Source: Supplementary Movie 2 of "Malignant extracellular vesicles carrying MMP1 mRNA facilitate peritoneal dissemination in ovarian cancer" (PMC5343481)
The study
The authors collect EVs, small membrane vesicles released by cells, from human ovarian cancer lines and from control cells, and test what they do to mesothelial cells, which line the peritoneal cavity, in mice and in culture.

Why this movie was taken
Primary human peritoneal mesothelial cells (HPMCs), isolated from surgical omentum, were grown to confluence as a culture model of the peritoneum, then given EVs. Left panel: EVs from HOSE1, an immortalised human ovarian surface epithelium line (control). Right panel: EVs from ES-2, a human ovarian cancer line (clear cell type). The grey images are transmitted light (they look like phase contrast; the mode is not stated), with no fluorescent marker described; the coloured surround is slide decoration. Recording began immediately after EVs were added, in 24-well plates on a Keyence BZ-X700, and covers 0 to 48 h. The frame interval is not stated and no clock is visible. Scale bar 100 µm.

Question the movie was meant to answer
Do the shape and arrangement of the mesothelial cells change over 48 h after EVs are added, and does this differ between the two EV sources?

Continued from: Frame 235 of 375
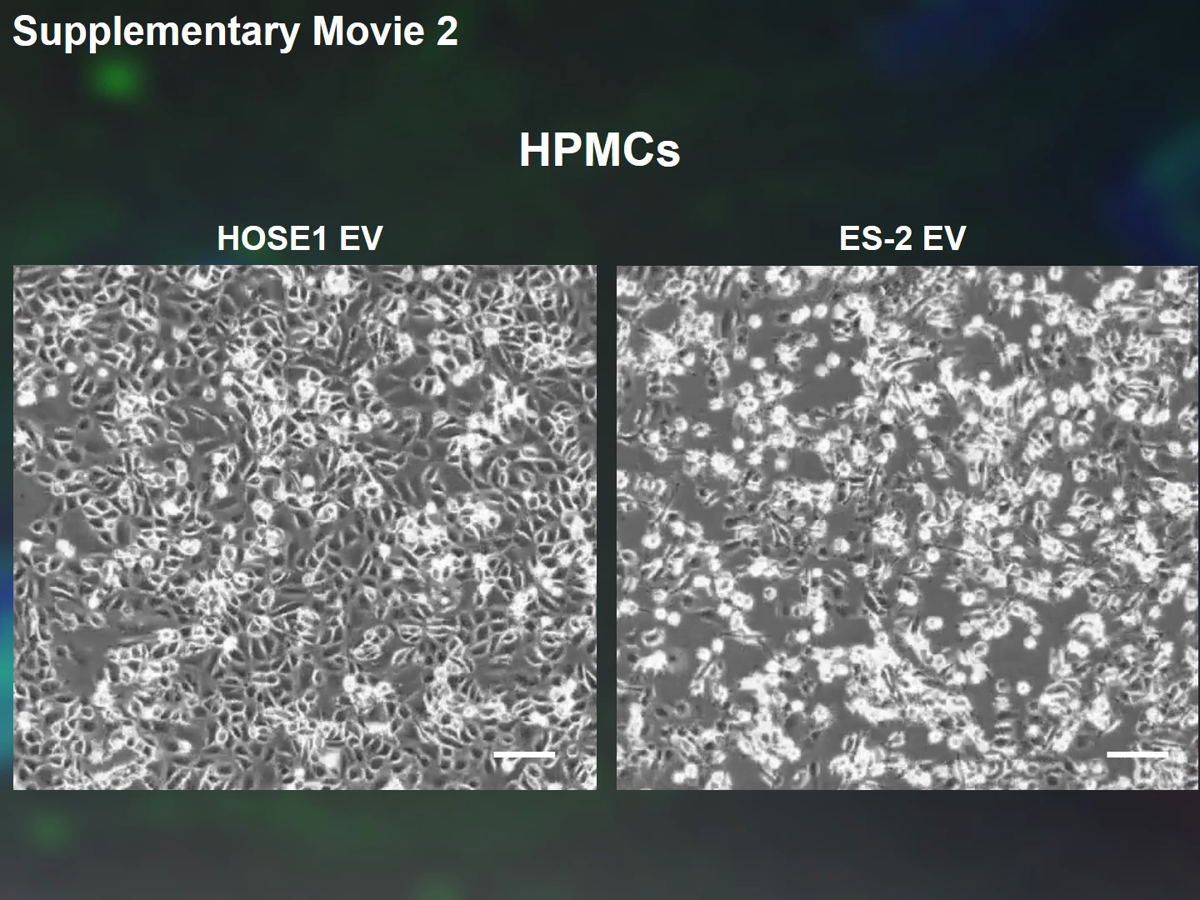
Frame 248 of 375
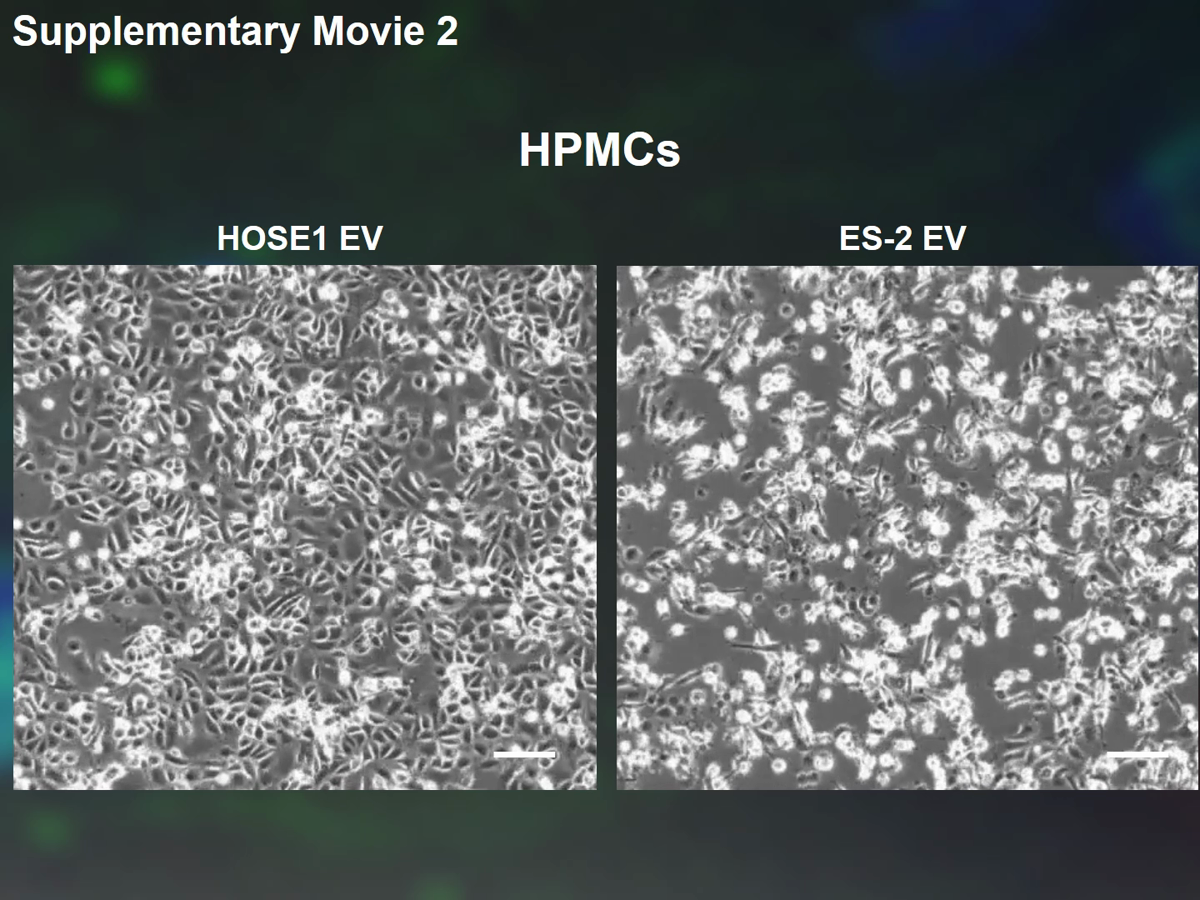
The ES-2-EV mesothelial cells keep exchanging places without rebuilding a sheet, so the culture is now a loose, shifting network of clumps. The large mass in the lower field, which the last note treated as a consolidating structure, soon breaks into smaller clusters and single round cells. Others then gather nearby, while a clear space opens beside them and widens; smooth area reaches about a fifth of the field. Such short-lived clumps suggest weak or readily remodelled contacts, so strong, lasting cell-cell attachment now looks less likely than the last note proposed. Slender spindles still lie between clumps, so some cells probably keep a grip and crawl. Round cells are not simply adrift either: about a third of the isolated ones are found again within 10 µm at the next image, 40 min later, so many are probably still held to the plastic or to neighbours. Cells inside clumps cannot be followed, so dispersal, death and re-spreading remain hard to separate there.

The HOSE1-EV cells also shift, and their bright clusters come and go, but most stay spread and touching. Their few smooth patches still hold broad cells with visible nuclei, so at least part of that area is thin cytoplasm, and the sheet remains largely continuous.

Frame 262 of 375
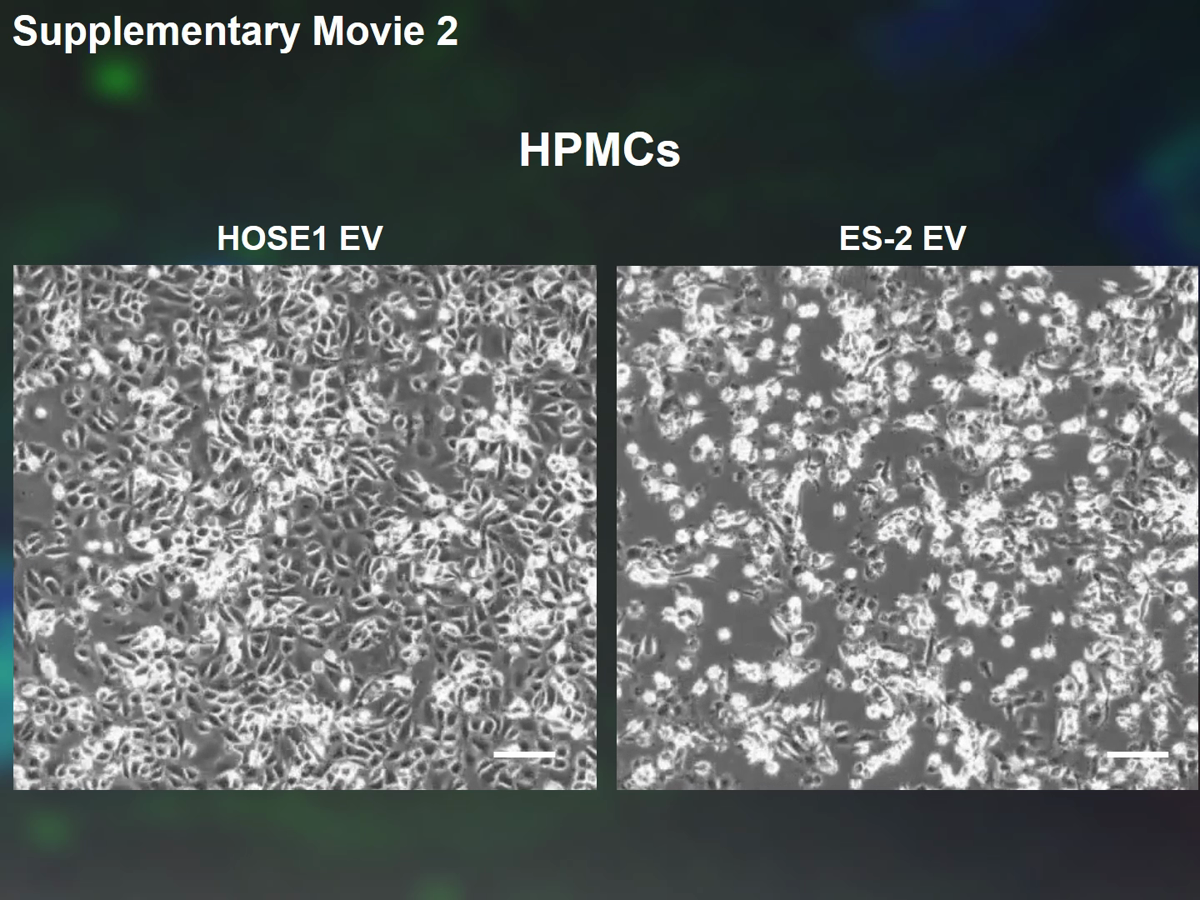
Some ES-2-EV mesothelial cells still grip the plastic, but that grip is not holding the sheet together. In the lower-left clear patch, one cell or a joined pair keeps a long, branched process stretched across the gap for over an hour. The process then bends and shortens, and it is gone as rounded bodies and a small clump occupy the area. A thinner process nearby is also lost. Stretching before recoil suggests that actomyosin tension pulls against a few remaining adhesions until they yield, although a dying cell could retract similarly. Meanwhile, a central gap widens and cells along one side draw into a bright, curved cord, as expected if contacts there still transmit pull. A small group of darker, flatter cells nearby stays put, so loss of spreading is uneven.

The HOSE1-EV cells regroup into shifting bright clusters, but most remain spread and touching, so similar movement there still does not break up the layer.

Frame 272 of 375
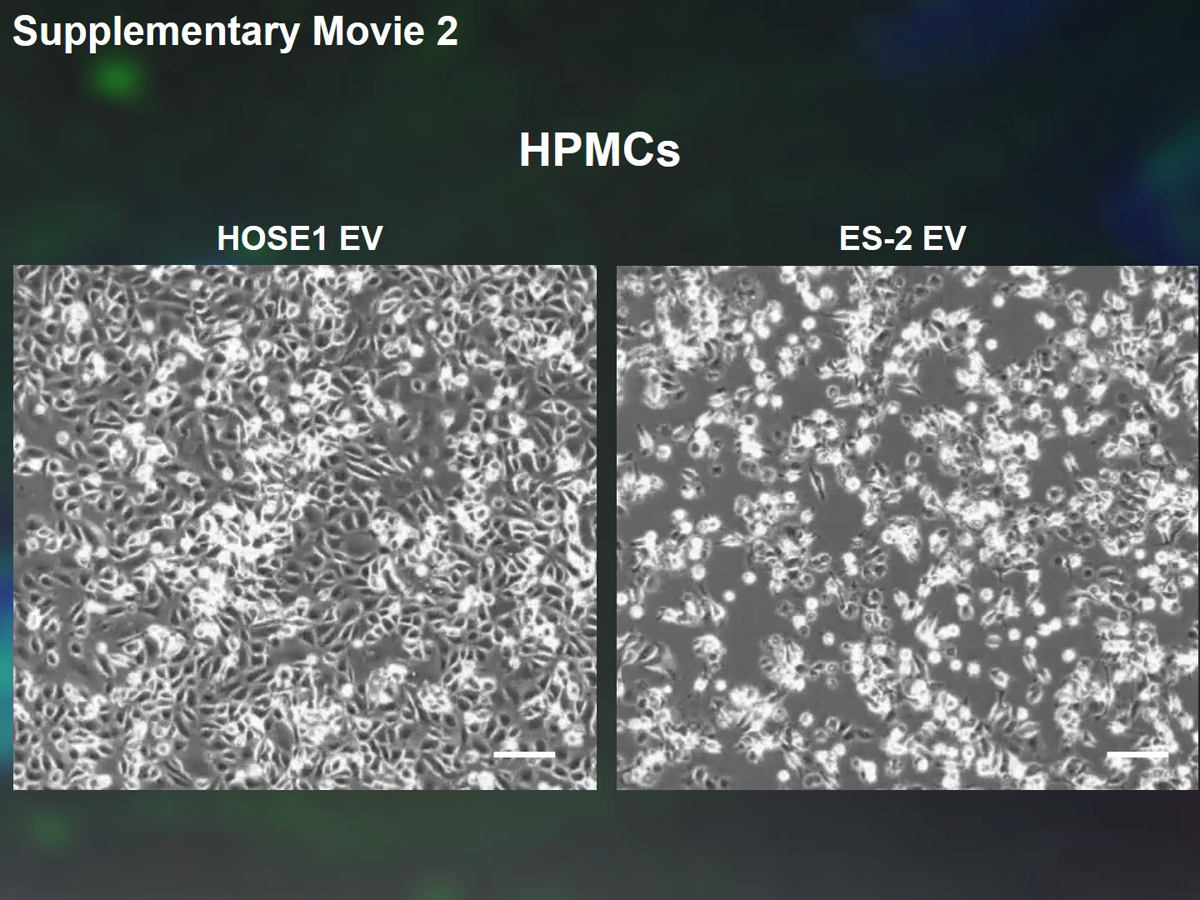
The ES-2-EV mesothelial cells are trading larger collective structures for smaller clumps and single rounded cells, so cohesion stays weak. The bright cord beside the central gap shortens, thickens and breaks into irregular clusters early in the interval. The last note read it as contacts transmitting pull; if they did, they did not last. A thin strand later links clumps in the lower field, then is lost too, while isolated round cells become more numerous toward the lower right. One slim, dark spindle near the central gap keeps almost the same place as its neighbours shift, so it is probably still attached; adhesion appears to fail unevenly. Whether the round cells are viable remains unknown.

The HOSE1-EV layer holds its cover without clearly repairing itself: smooth patches stay near 5% of the field. Elongated cells line up beside a patch in the upper half but do not narrow it, cells move part-way into openings toward the left edge, and a bright cluster left of centre gathers. Opening and re-spreading roughly cancel there, whereas the ES-2-EV gaps, now about a quarter of the field, go on growing slowly.

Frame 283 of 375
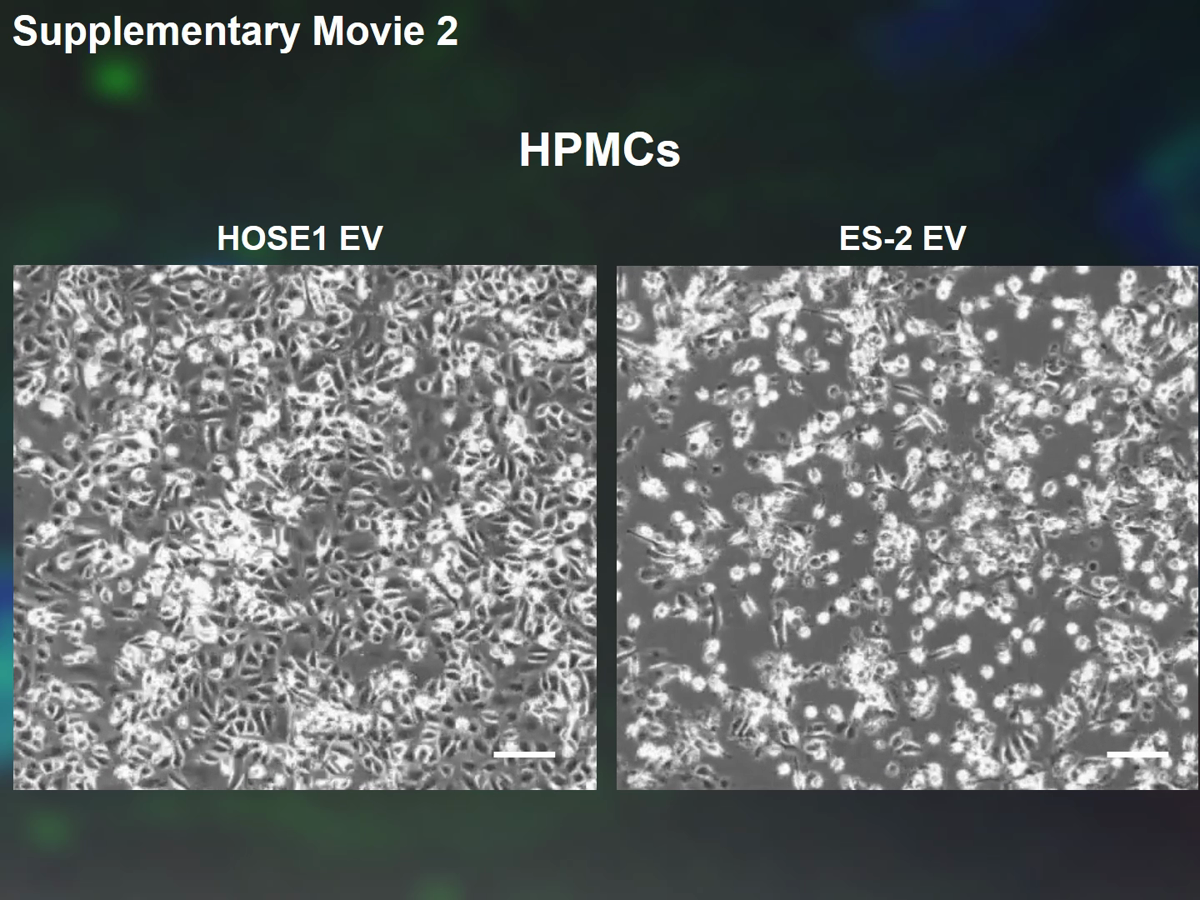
Many ES-2-EV mesothelial cells still grip the plastic and hold an elongated shape, although the sheet stays broken. A curved chain of cells in the lower centre forms early, then is gone as slim spindles become more obvious. A fan of spindles above the centre, and upright cells in the lower-left gap, keep roughly their places through the later part of the interval. The tallest of these, probably a joined pair rising from a clump, then shortens, as expected if tension is pulling against few adhesions. The last note leaned too heavily on rounding: cells are mixed in state. Polarised crawling could explain the spindles, but a mesenchymal shift needs markers. Meanwhile, a thick mass gathers in the upper left and a lower-right gap widens. A granular cluster right of centre could contain blebbing cells or debris, so some death remains plausible.

The HOSE1-EV cells still shift clusters locally while remaining mostly spread and touching, so continuity is maintained despite movement.

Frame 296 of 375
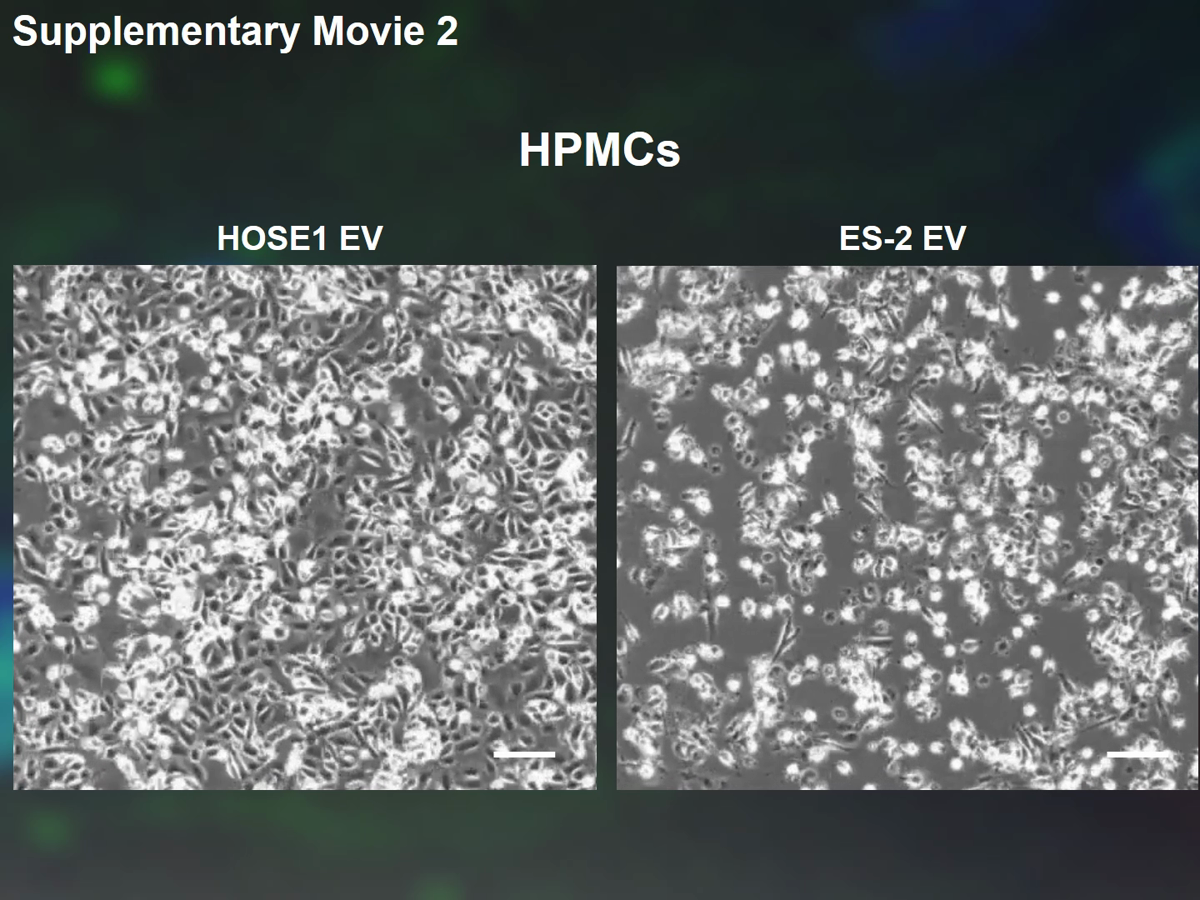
The ES-2-EV mesothelial cells can still hold a polarised, attached shape for some time, but they do so as individuals or pairs and the sheet does not close. In the lower-left gap, two slim cells lengthen side by side, then tilt and splay apart while staying close to the clump below. The last note stressed this pair's shortening as tension beating weak adhesions; its renewed extension suggests that grip is being remade as well as lost. A neighbouring upright spindle and the fan above the centre largely persist, so front-rear polarity and some adhesion probably survive. Meanwhile, the granular cluster right of centre loosens into smaller groups and single cells, which fits weak contacts and makes a fixed heap of debris less likely, though some cells may be dying. The central gap stays open.

The HOSE1-EV well is now changing too. More of its cells turn thick and bright, from about 17% to 20% of the field in under 3 h, although the large left-of-centre cluster loosens. Piling, partial retraction or a slight focus change could cause this. A small patch near the centre becomes clearer but still holds broad, thin cells, and total smooth area stays near 5%, so the layer thickens unevenly without visibly breaking.

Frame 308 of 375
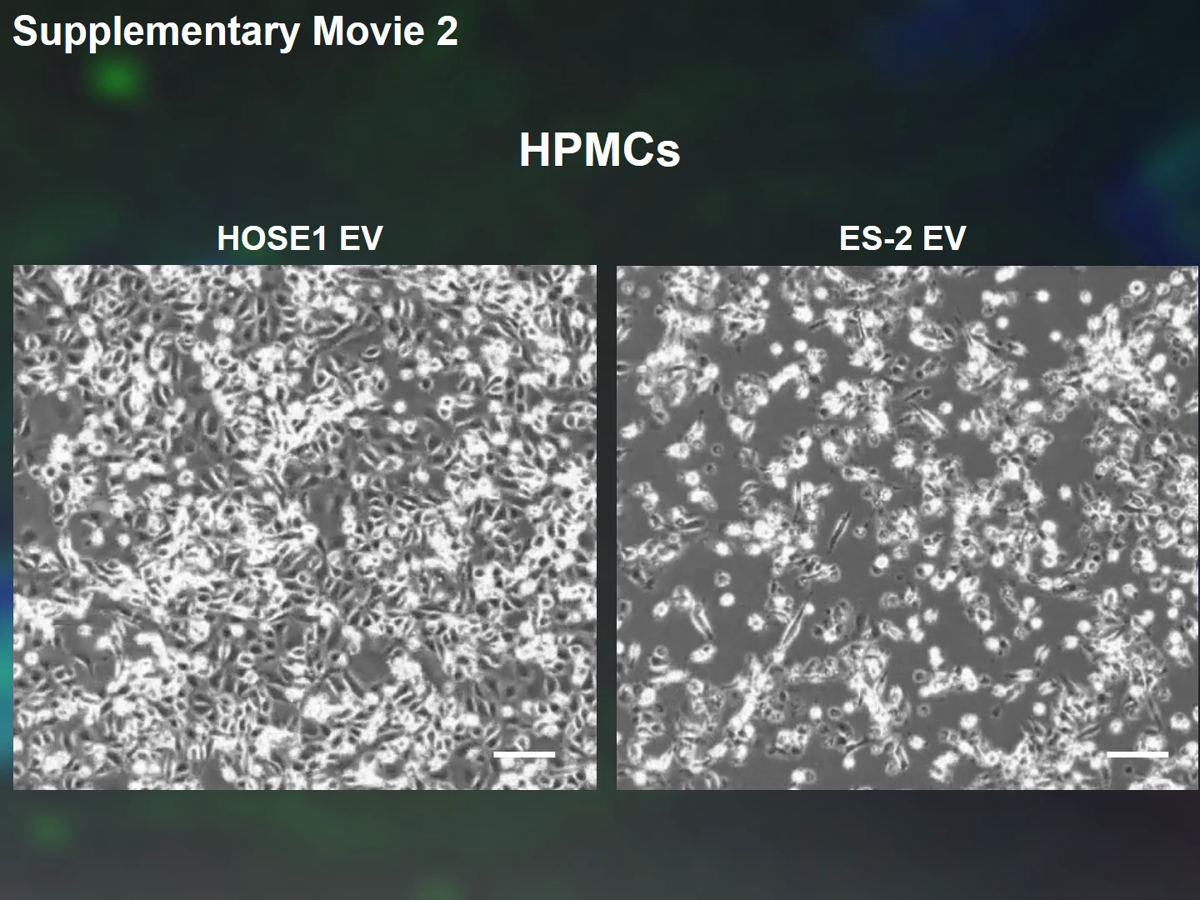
The ES-2-EV mesothelial cells that keep a grip continue to polarise, but their elongation does not rebuild the sheet. The splayed pair in the lower-left gap draws back together into a straight, thicker bundle that lengthens from the clump below, while the upright spindle nearby tilts but stays in place. Late in the interval, another spindle appears in the central gap, isolated from its neighbours, and lengthens. It could be a rounded cell re-spreading or a crawling arrival; either would need working adhesions and a polarised cytoskeleton, so some of these cells are clearly not dying. The fan above the centre also persists.

Collective contacts remain less stable: the lower part of the cell column beside the central gap disperses, although a clump in the lower centre gathers early and largely holds. Single-cell attachment therefore seems better preserved than sheet cohesion.

In the HOSE1-EV well, neighbours narrow the clear patch near the centre as another, still holding flat cells, opens toward the left, so stretching and refilling roughly balance. Cells also go on bunching into larger bright clusters, which now cover more than a fifth of the field, so this layer keeps its cover but not its even, flat form.

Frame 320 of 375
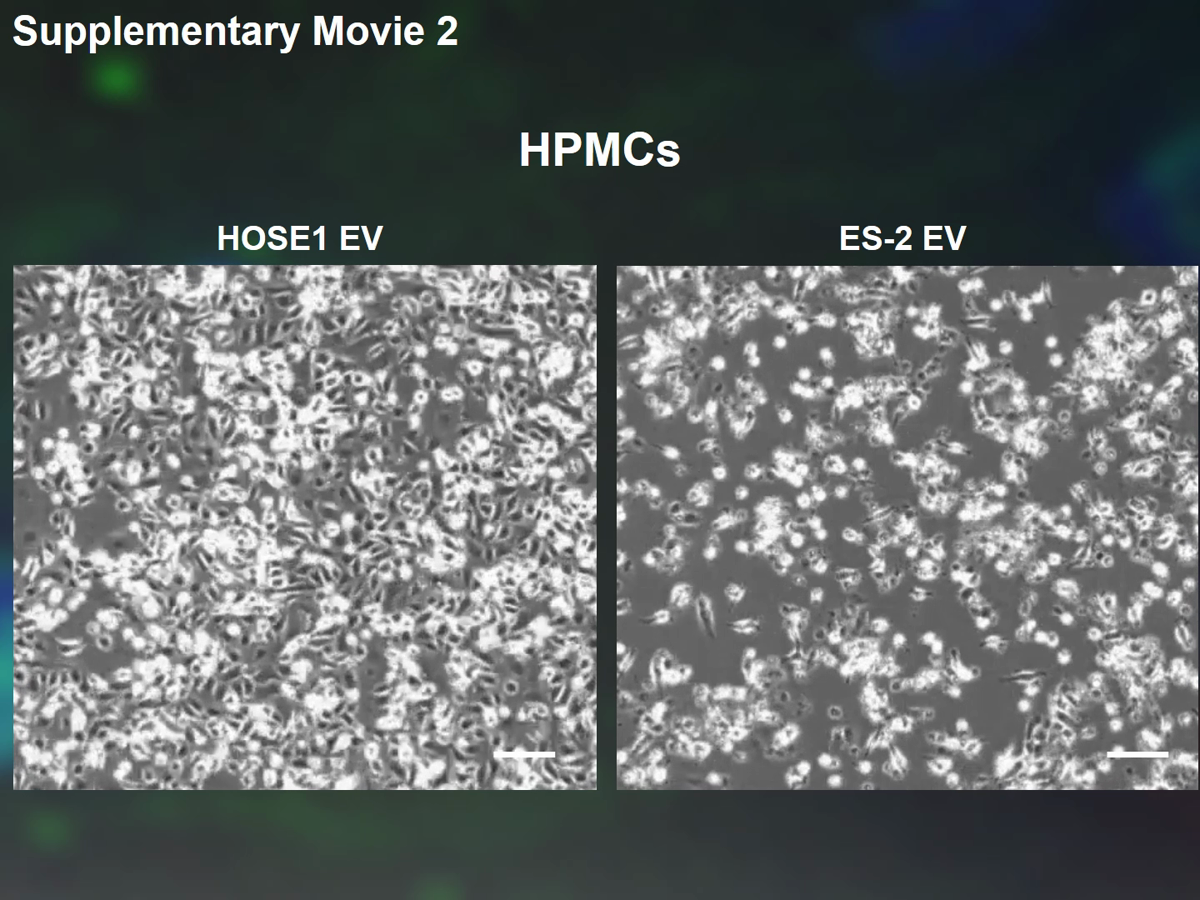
The ES-2-EV mesothelial cells are losing some of their longest-held grips while others polarise elsewhere, so attachment is turning over without closing the sheet. The straight bundle near the lower-left gap outlasts the clump at its base, which disperses first; it then thins, shortens and is gone by the end. The isolated central spindle and most of the fan above the centre are lost too, probably through adhesion failure and recoil, although crawling away or death could look the same. Meanwhile, the upright spindle in the lower-left gap persists and another lengthens in the lower right, so polarity is not lost everywhere. A lower-centre clump broadly survives and the upper-right mass thickens; the last note was therefore too confident that single-cell attachment outlasts cohesion.

The HOSE1-EV cells draw into clusters as smooth patches widen along the left side, so opening locally exceeds refilling there. These may be thin cytoplasm or exposed plastic, but elsewhere most cells remain spread and touching.

